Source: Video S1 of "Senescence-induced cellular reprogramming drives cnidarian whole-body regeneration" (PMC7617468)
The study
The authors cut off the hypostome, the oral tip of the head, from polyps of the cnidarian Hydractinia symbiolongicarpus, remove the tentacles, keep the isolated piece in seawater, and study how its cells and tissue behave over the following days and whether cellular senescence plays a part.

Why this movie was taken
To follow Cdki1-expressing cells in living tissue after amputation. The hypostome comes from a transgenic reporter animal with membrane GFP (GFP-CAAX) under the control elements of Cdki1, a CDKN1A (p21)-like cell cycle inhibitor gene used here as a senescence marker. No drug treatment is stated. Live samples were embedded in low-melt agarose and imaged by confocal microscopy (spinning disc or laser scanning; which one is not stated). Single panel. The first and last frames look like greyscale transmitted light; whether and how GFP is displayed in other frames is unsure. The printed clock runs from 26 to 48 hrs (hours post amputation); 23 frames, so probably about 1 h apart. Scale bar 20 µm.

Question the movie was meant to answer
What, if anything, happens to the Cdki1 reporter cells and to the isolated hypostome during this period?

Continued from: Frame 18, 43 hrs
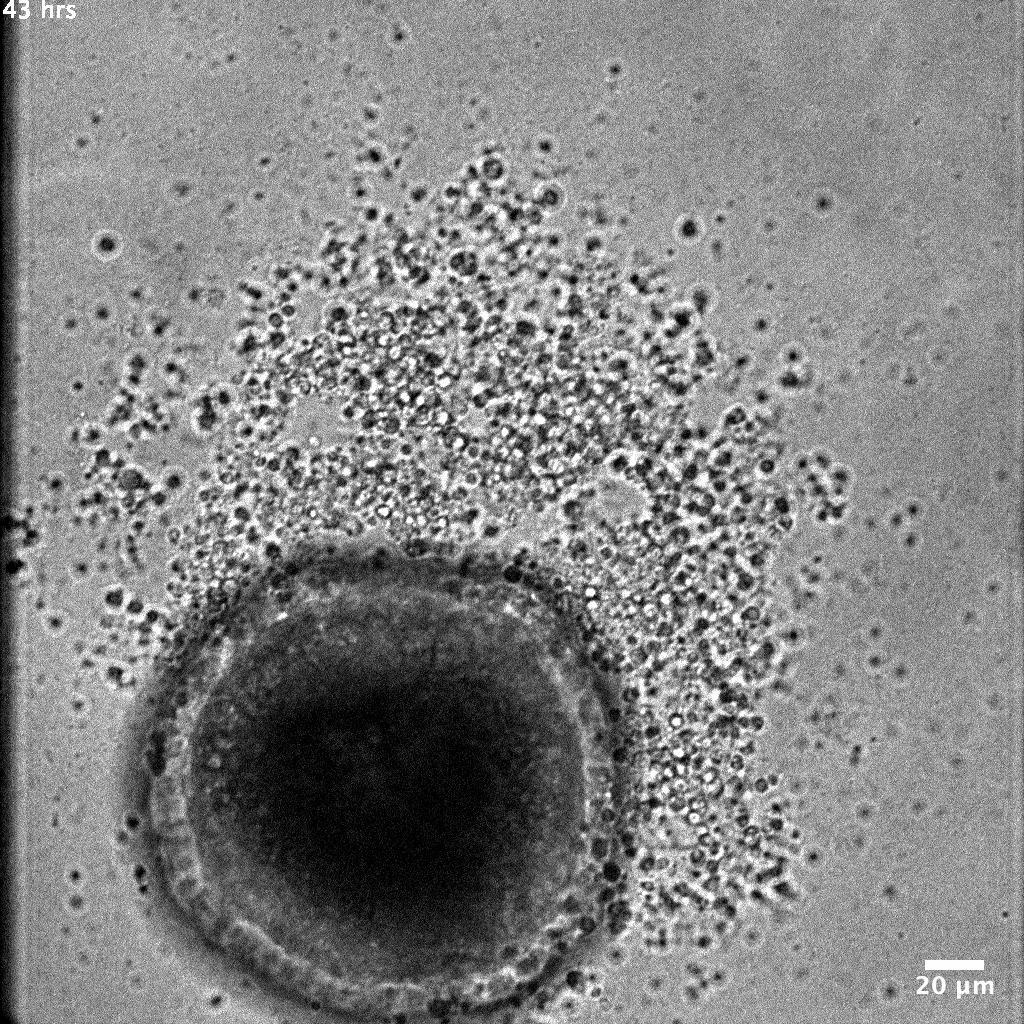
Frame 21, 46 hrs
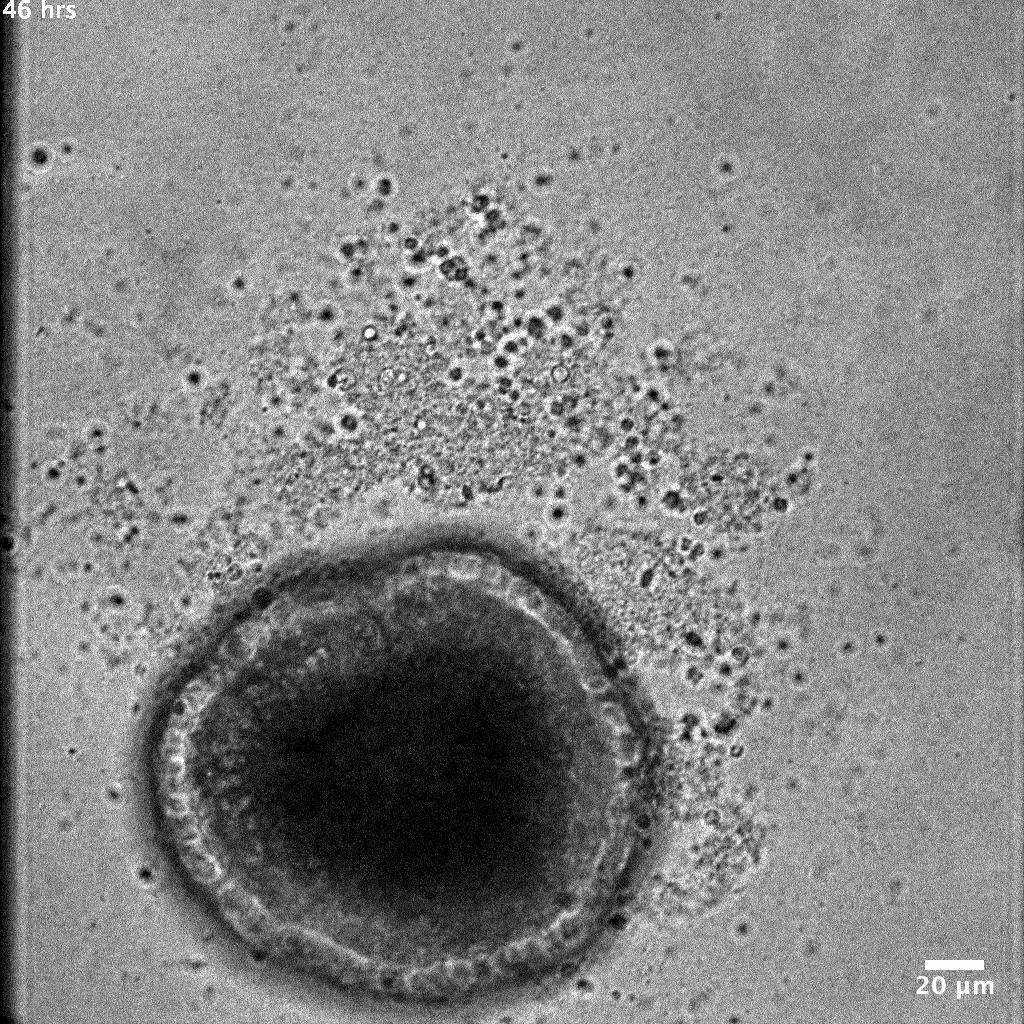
The material released at 33 hours is now breaking down where it lies, while the hypostome stays organised. Densely packed round bodies give way to fine granular residue, first in patches near the tissue at 44 hours, more widely by 45, and across most of the pile by 46. The residue roughly keeps the pile's footprint and its fine grains are resolved, so lysis explains this better than dispersal or the settling out of focus I suggested earlier. Membrane-bound cells or fragments, cut off from the epithelium, have probably lost integrity; microbial breakdown could contribute. Scattered round bodies persist, perhaps intact cells or resistant stinging capsules.

The epidermis now shows partitioned, rounded cells around nearly the whole perimeter, including the side facing the mass, strengthening the case for a sealed wall. Epitheliomuscular tension, or rolling, makes the outline slightly angular, but its width stays about 170 µm. Death is therefore largely confined to expelled material; without distinguishable GFP, whether that included Cdki1 cells remains unknown.

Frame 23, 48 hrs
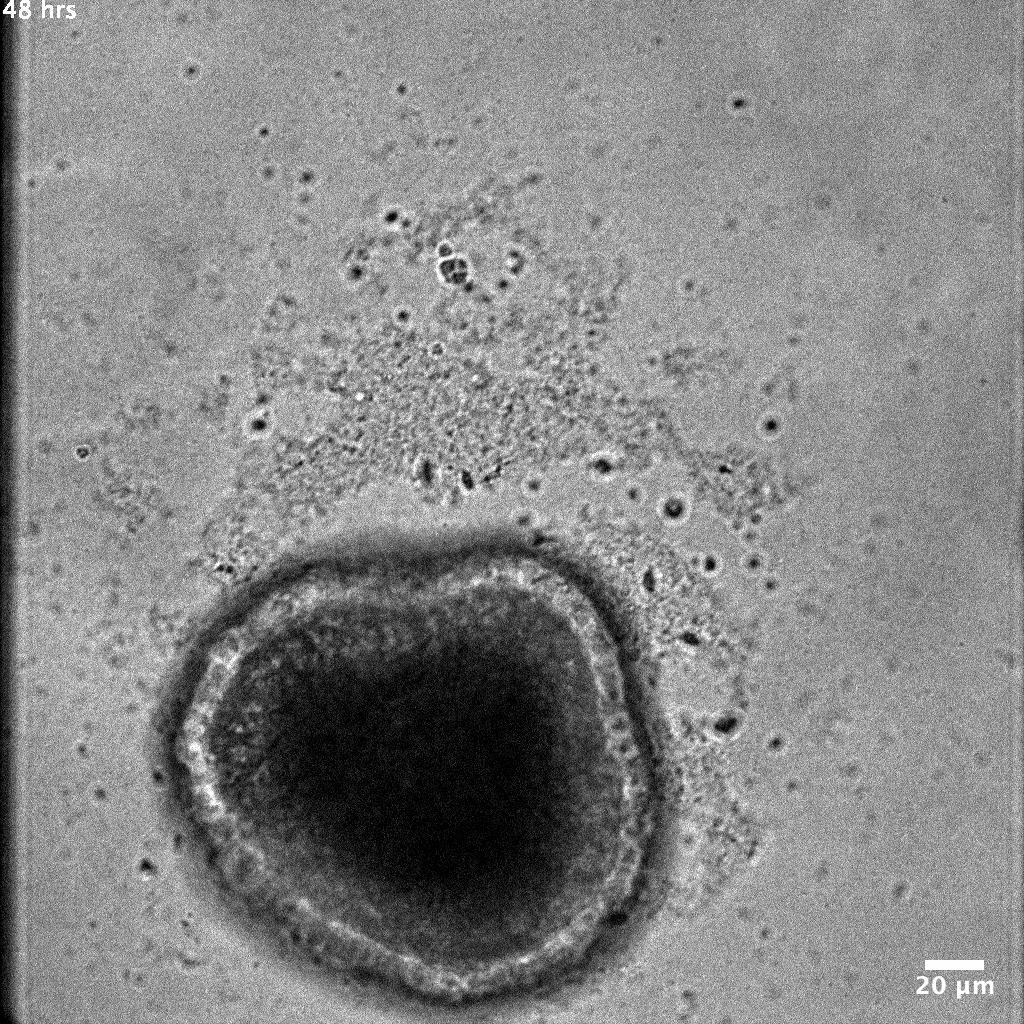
The released material completes most of its breakdown while the hypostome stays whole. Most of the remaining round bodies disappear by 47 hours and few are left by 48. The fine residue stays in place but thins, with clear patches opening in it. Lysis probably continues, but the few loose round bodies lie in different places each hour, so some may have drifted off or could be scavenging microbes; my earlier reading of them as intact cells is less secure. A compact, partitioned clump and several elongated dark bodies about 6-8 µm long persist. At least one of the elongated bodies, beside the hypostome's flank, lies within about 2 µm of the dark oval seen since 27 hours, so it predates the discharge and is probably the same object. The others emerge from the clearing residue and could be resistant stinging capsules; in Hydractinia feeding polyps the hypostome carries only small euryteles (PMC8917316). They could equally be debris that was already there.

The hypostome becomes blunt-cornered by 48 hours, its wall flattening and dipping slightly toward its centre on the side facing the residue, probably through uneven epitheliomuscular tension, or rolling. The outer layer stays continuous and the width near 170 µm; less distinct cell partitions may reflect focus.

Thus this movie shows one large discharge, survived by the tissue. Expulsion of Cdki1 cells remains plausible but unproven without distinguishable GFP, and no regenerated head structure is evident.

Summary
The isolated hypostome is a piece of two contractile epithelia on a thin mesoglea, probably around a remnant of the gastric cavity. It starts with essentially no i-cells, as known from other work, so it must depend on its somatic cells. At 26 hours it is compact with a continuous margin, and by 28 hours it rounds up, probably through epitheliomuscular tension. It shifts abruptly by about 33 µm at 30 hours and shows rounded outer cells by 31. Between 32 and 33 hours it releases a mass of bodies mostly 3-5 µm wide and moves about 95 µm away, and its outer layer cannot be traced on the side facing the mass. It is nearly circular again by 34 hours with a visible rim all round, near its earlier width of 170-180 µm, and has no second burst. From 35 to 43 hours it keeps moving while the released material spreads, loosens and then thins. From 44 to 48 hours that material breaks down into granular residue, probably by lysis, while the partitioned outer epithelium stays continuous. No head structure is visibly rebuilt.

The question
The movie answers the question partly. For the hypostome the answer is clear: the 32- and 33-hour frames bracket a single large discharge, the 34- to 43-hour frames show coherent tissue afterwards, and the 44- to 48-hour frames show the released material degrading outside it. For the Cdki1 cells there is no answer, because no GFP can be distinguished in any frame. Expulsion of senescent cells would fit what is seen, but gut contents, dissociated cells and local rupture remain possible. The exit site is hidden, and reporter expression alone would not prove senescence. A GFP channel across 32-34 hours, with a second senescence marker, would be decisive.

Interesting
First, the released bodies largely keep their form for about 11 hours, then most break down within about three. They may be cells that die after losing epithelial contact, or be digested by microbes or their own enzymes. I am fairly confident of the breakdown, not its cause. Viability dyes, caspase reporters and antibiotic-treated controls could separate these.

Second, the tissue releases a large mass within an hour yet regains its width and a smooth rim an hour later. This suggests pressure-driven release through a mouth or a resealing break, with moderate confidence; one plane cannot measure volume. Regenerating Hydra spheroids rupture through both epithelia and typically reseal within about 10 minutes, with the largest holes open for nearly an hour (PMC11925399), although Hydra lives in fresh water, where osmotic swelling should be stronger. Faster volumetric imaging with membrane and actin labels, with and without a muscle relaxant, would test it.

Third, elongated dark bodies about 6-8 µm long outlast the rounded material at 48 hours. At least one lies where a dark oval had sat since 27 hours, so it cannot be counted as discharged material. The others could be stinging capsules, perhaps small euryteles, the only type found in the hypostome of feeding polyps (PMC8917316), but this is a tentative guess. Capsule-specific staining or minicollagen antibodies would test it, and sequencing the released mass would reveal its cell types.

